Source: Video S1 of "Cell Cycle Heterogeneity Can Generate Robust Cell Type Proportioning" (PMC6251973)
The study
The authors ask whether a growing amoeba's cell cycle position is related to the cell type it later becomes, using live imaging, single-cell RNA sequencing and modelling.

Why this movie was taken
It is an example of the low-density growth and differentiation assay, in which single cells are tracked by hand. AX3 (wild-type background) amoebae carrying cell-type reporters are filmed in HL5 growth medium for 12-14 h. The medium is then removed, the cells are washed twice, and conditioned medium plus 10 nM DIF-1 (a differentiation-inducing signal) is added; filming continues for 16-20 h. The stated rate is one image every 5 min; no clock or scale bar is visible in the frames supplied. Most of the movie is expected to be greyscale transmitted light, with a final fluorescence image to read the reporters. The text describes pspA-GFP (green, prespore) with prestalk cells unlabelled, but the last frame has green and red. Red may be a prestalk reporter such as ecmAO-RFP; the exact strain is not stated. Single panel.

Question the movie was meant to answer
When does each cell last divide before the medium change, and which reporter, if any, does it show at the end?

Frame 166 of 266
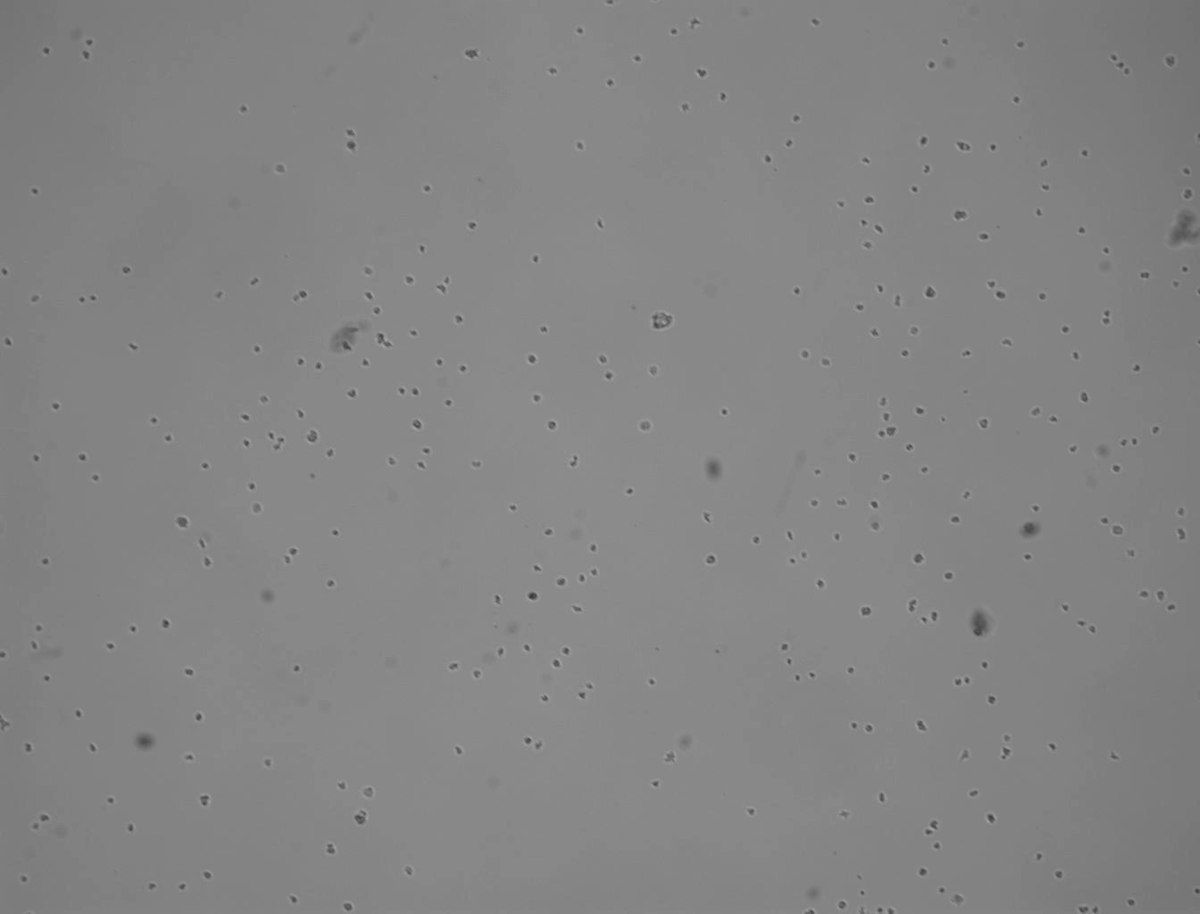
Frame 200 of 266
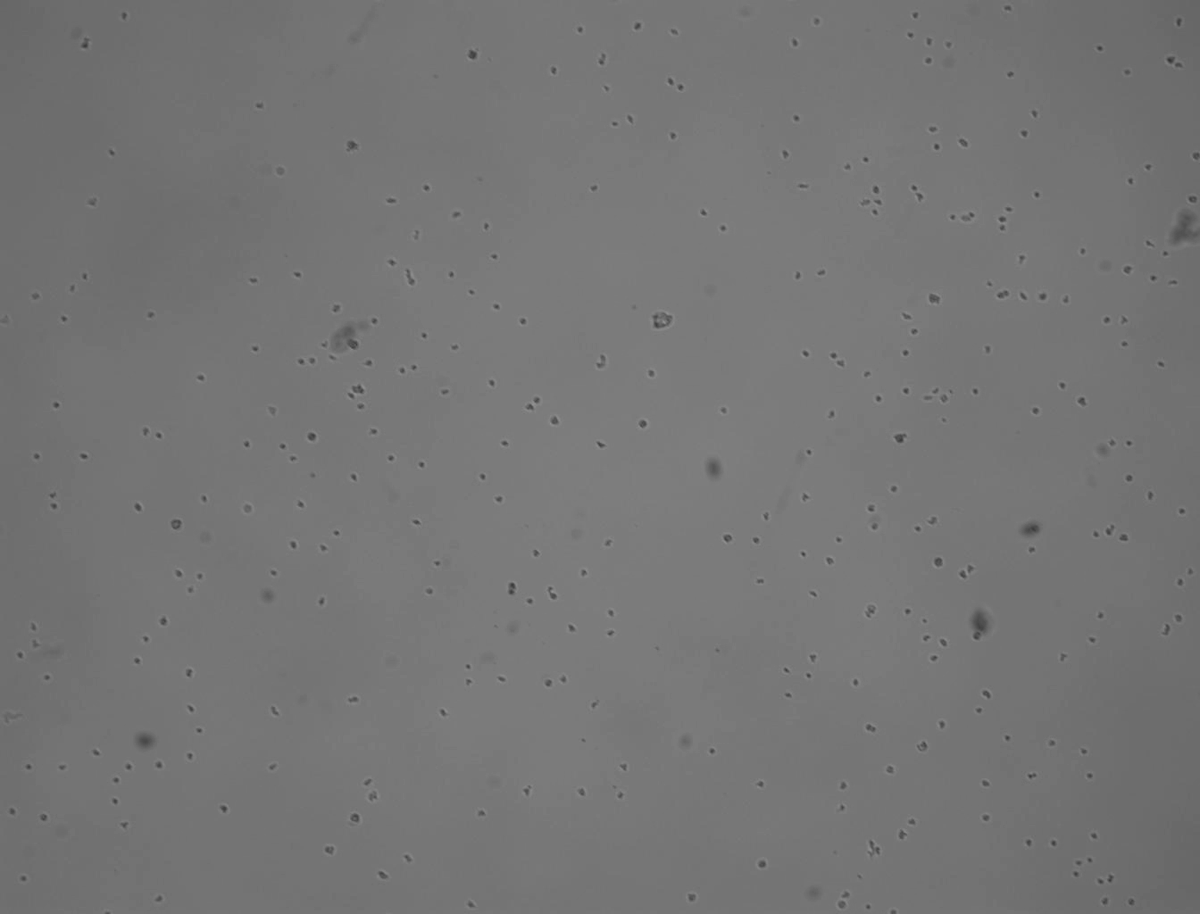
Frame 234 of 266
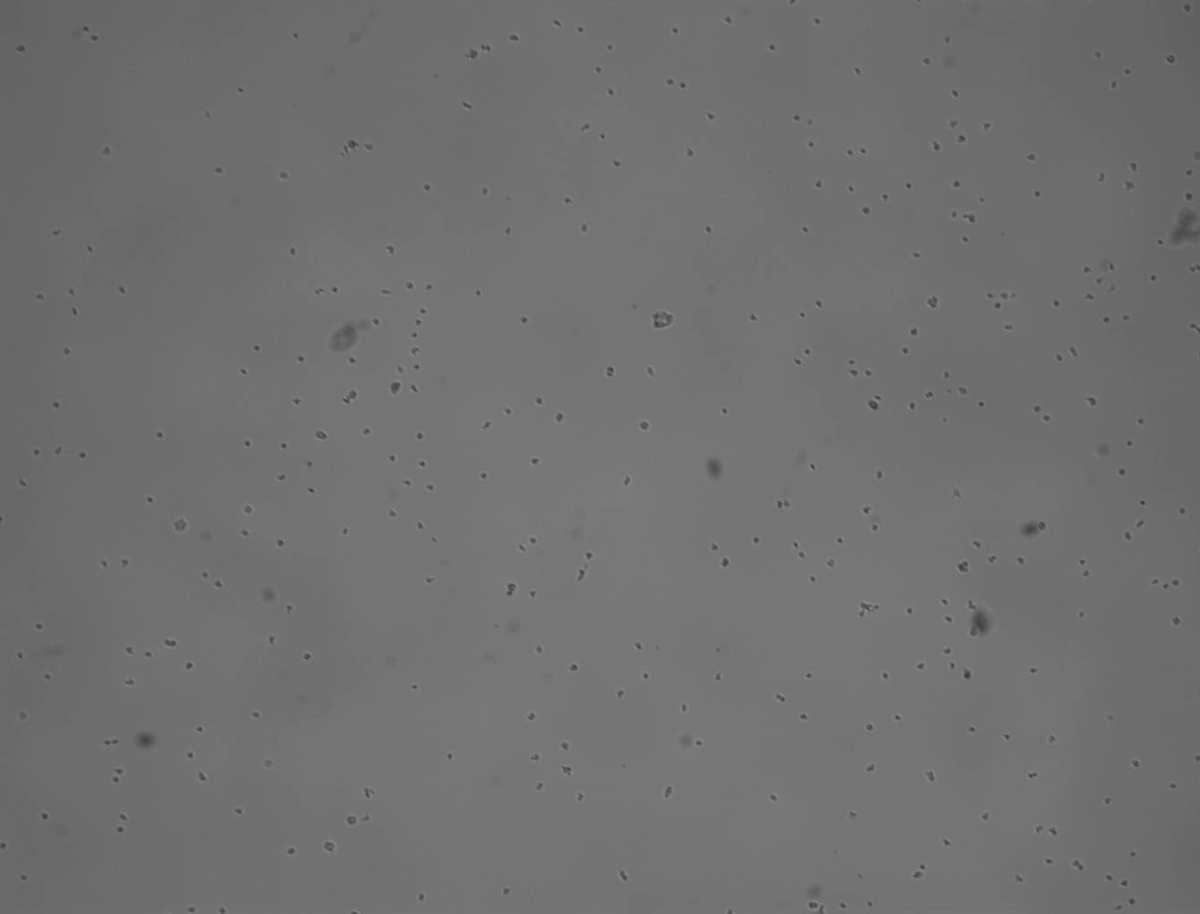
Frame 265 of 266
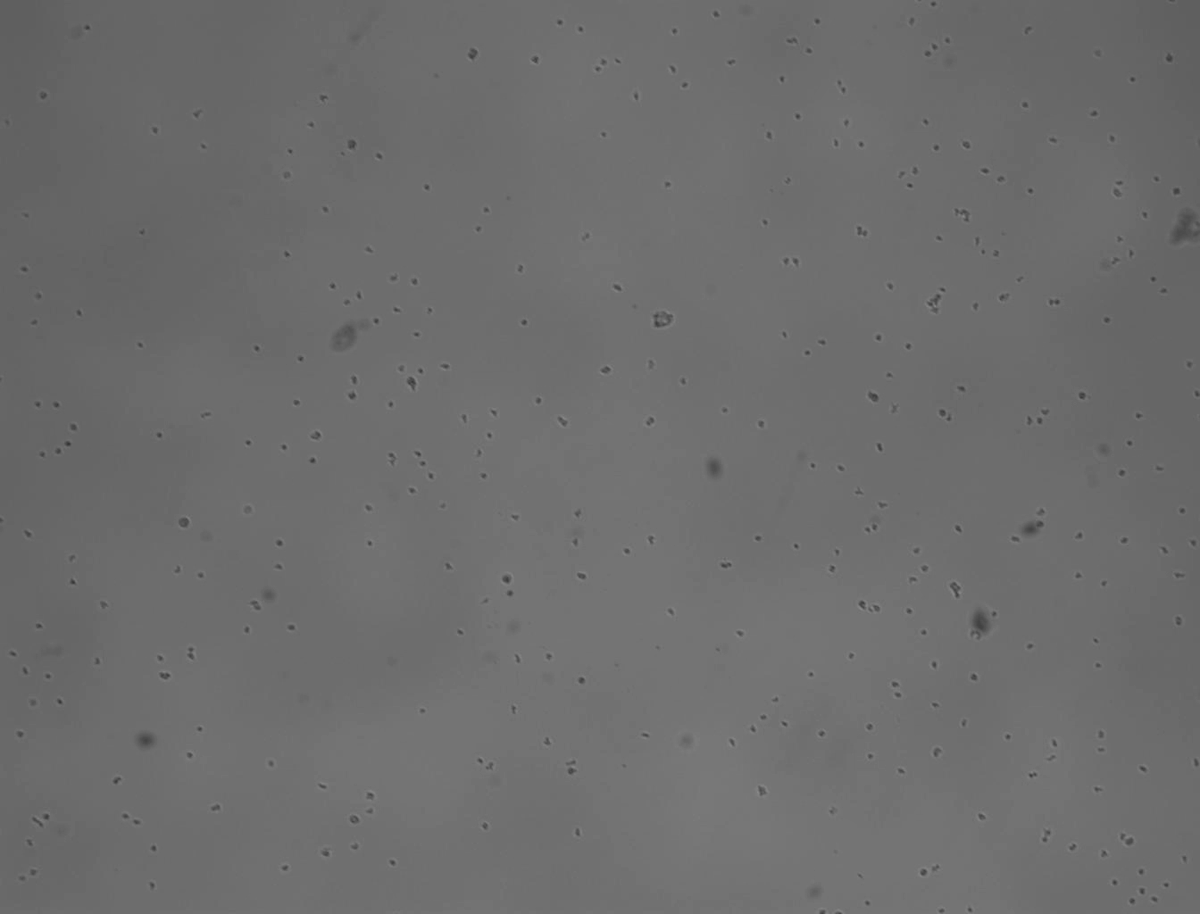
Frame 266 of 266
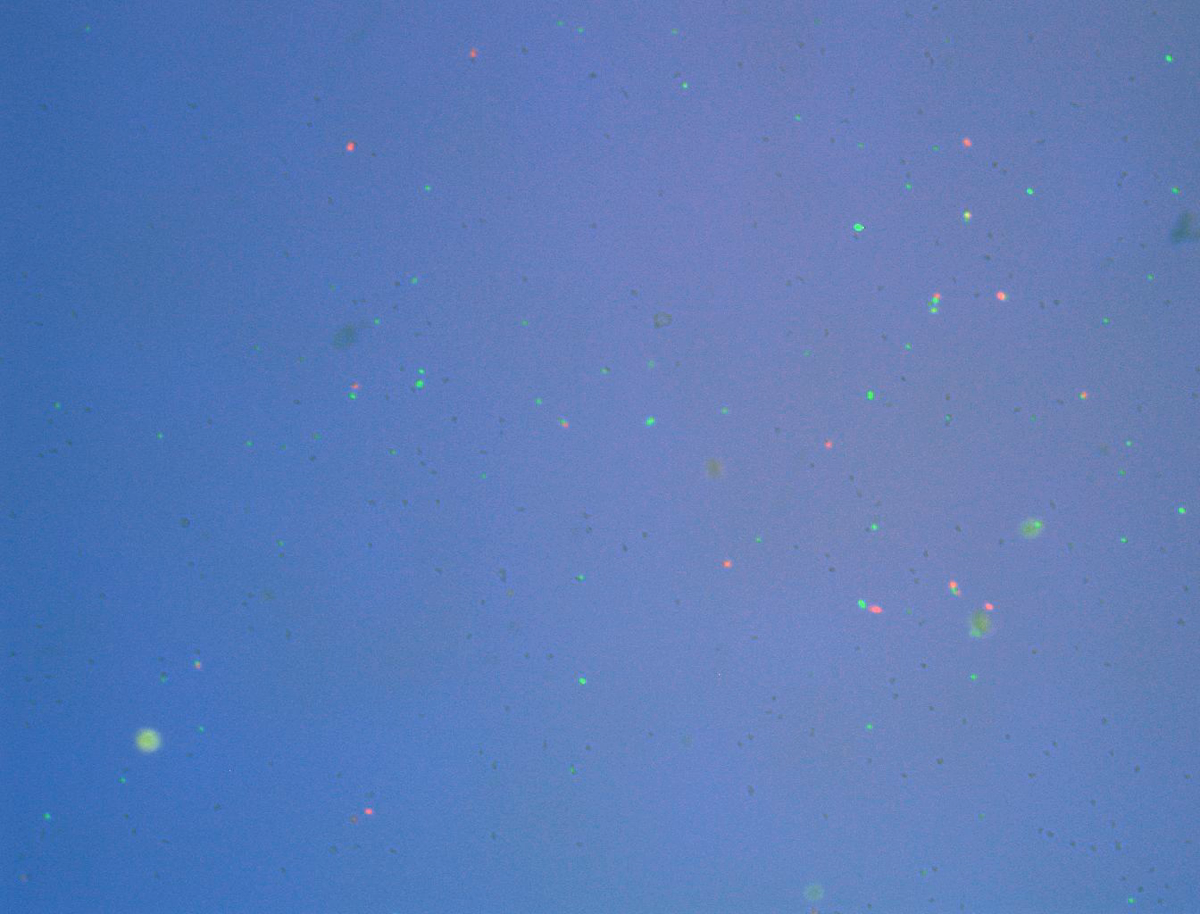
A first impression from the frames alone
About half of the probable prestalk signals have pspA-GFP touching or overlapping them. Seen: of about 20 second-reporter signals, about half lie against or over pspA-GFP, although only about a fifth of bodies carry pspA-GFP and the cells are sparse. In the close-up, pspA-GFP lies to one side in one pair and below in another, so one constant channel offset does not account for both. Inference: contact may promote opposite fates, differentiated cells may stick together, or some cells may co-express both reporters and move between exposures. Any of these matters for an assay meant to score isolated cells.

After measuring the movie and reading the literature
Red and green fate signals share large bodies
In one final image, 10 of 18 red (future stalk) signals touch or overlap green (future spore) ones, but red signals mostly lie in large cells or clumps, and equally large bodies without red contain green about as often, so no special link between opposite fates is shown.

What cannot be tested comes first: reporters were imaged once, with no single-colour controls, and the only other movie lacks fate reporters. Cause and order are therefore open.

The pairing is seen. In frame 266, 10 of 18 red (ecmAO-RFP, as Fig 2A labels what appears to be this image) have green (pspA-GFP) within 16 px, at 9 sites, whichever of three green thresholds is used. Offsets point in different directions, and isolated reds carry little green, so neither a constant shift nor bleed-through explains it. Five sites have peaks 4.5-15 px apart and are best read as neighbouring cells. Four have peaks 2-3 px apart, where co-expression, overlap and motion cannot be separated.

Shuffling colours among fluorescent spots gives 3.1 reds with green within 12 px against 9 observed (p<0.001). That test ignores body size. In frame 265, 9 of 14 red bodies are large, against 14 of 62 green-only and 16 of 263 unlabelled. Compared with similar-sized bodies containing no red, red bodies hold green no more often: 6 against 5.9 expected in f265, 7 against 9.5 in the frame-266 transmitted-light channel. So large bodies, some visibly multi-lobed, are enough to account for most of the pairing. With 9 sites a modest preference remains possible, and green-green neighbours are oddly rare (1 against 4.4 at 4-12 px).

The residue is that red favours large bodies beyond area: 10 of 14 against 4.4 in f265 and 15 of 17 against 6.8 in B266. Red bodies tracked for all 35 frames were large 77% of the time, unlabelled ones 15%. Results against a red-specific effect: volume weighting reduces f265 to p=0.08, and green is also enriched in B266, where the fluorescence overlay may bias segmentation. Three reds have no f265 body, and some large red bodies look like single large cells. I withdraw the claim that green simply follows area.

The paper shows such pairs in Fig 2A but, in the passages and Figs 2-4, 6 and 7 that I opened, does not count contacts or relate fate to body size. It reports <1% double-positive cells by FACS. Unlike neighbours are expected from known salt-and-pepper differentiation. What is left as new is small: a count in one field, and a possible size or contact variable in an assay scored by single-cell tracking. Two-colour time-lapse with nuclear counts would decide it.

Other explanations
1. Co-expression in one cell: about 10% for most contacts, about 35% for at least one. FOR: 4 of 9 sites have peaks 2.0-2.8 px apart; the body at (1084,394) looks compact. AGAINST: 5 of 9 sites are 4.5-15 px apart; the paper's FACS gives <1% double, but on cells harvested in EDTA from 20 h plates.
2. Contact promotes opposite fates, or sisters diverge: about 10%. FOR: colour shuffle p<0.001; few green-green neighbours. AGAINST: no excess after area matching. Order and lineage untested.
3. Differentiated cells stick together: about 15% as a contributor. FOR: red bodies persistently large over 35 frames. AGAINST: green-only bodies mostly small (14 of 62 large in f265). Direction untested.
4. Detection bias, bigger objects giving more visible red: about 20% as a contributor to the size effect. FOR: weighting by area^1.5 weakens it in f265 (9 against 6.1, p=0.08). AGAINST: it persists in B266 (15 against 8.5, p=0.0005).
5. Channel offset, bleed-through or motion alone: about 5%. Offsets point different ways and bleed is weak; motion could affect the 4 closest sites.
6. Chance without clumping: <3%, by the colour shuffle.

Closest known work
Nearest: PMC6251973 (source, opened): same assay and apparently the same image; <1% double-positive by FACS; does not count contacts or relate fate to final body size in what I read.
PMC13186565 (opened, passages): same kind of low-density tracking with pspA-GFP; fate against cell cycle.
PMC3838634 (opened, passages): salt-and-pepper fates through differing DIF thresholds, so unlike neighbours are expected; no low-density contact counts in passages read.
PMC4406040 (opened, passages): prestalk and prespore cells arise intermixed, with DIF-1 feedback akin to lateral inhibition, in aggregates.
Left as new: the count of red-green contacts in this image, and red's association with large bodies. Gomer and Firtel 1987 is cited there but was not opened.

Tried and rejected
Constant shift and bleed-through as full explanations: rejected. Opposite-fate preference: p<0.001 in a colour shuffle, but p=0.59 and 0.94 against area-matched bodies without red. My first claim that green follows area alone: true in f265, false in B266, so withdrawn. My first matched null reused red bodies; replaced by a check. B266 comes from the composite, so its segmentation may be affected by the fluorescence overlay. Green pairs <4 px merge in detection, so they cannot be compared with red-green pairs. Medium-change frame not cleanly identified, so whether partners met before it was not tested.

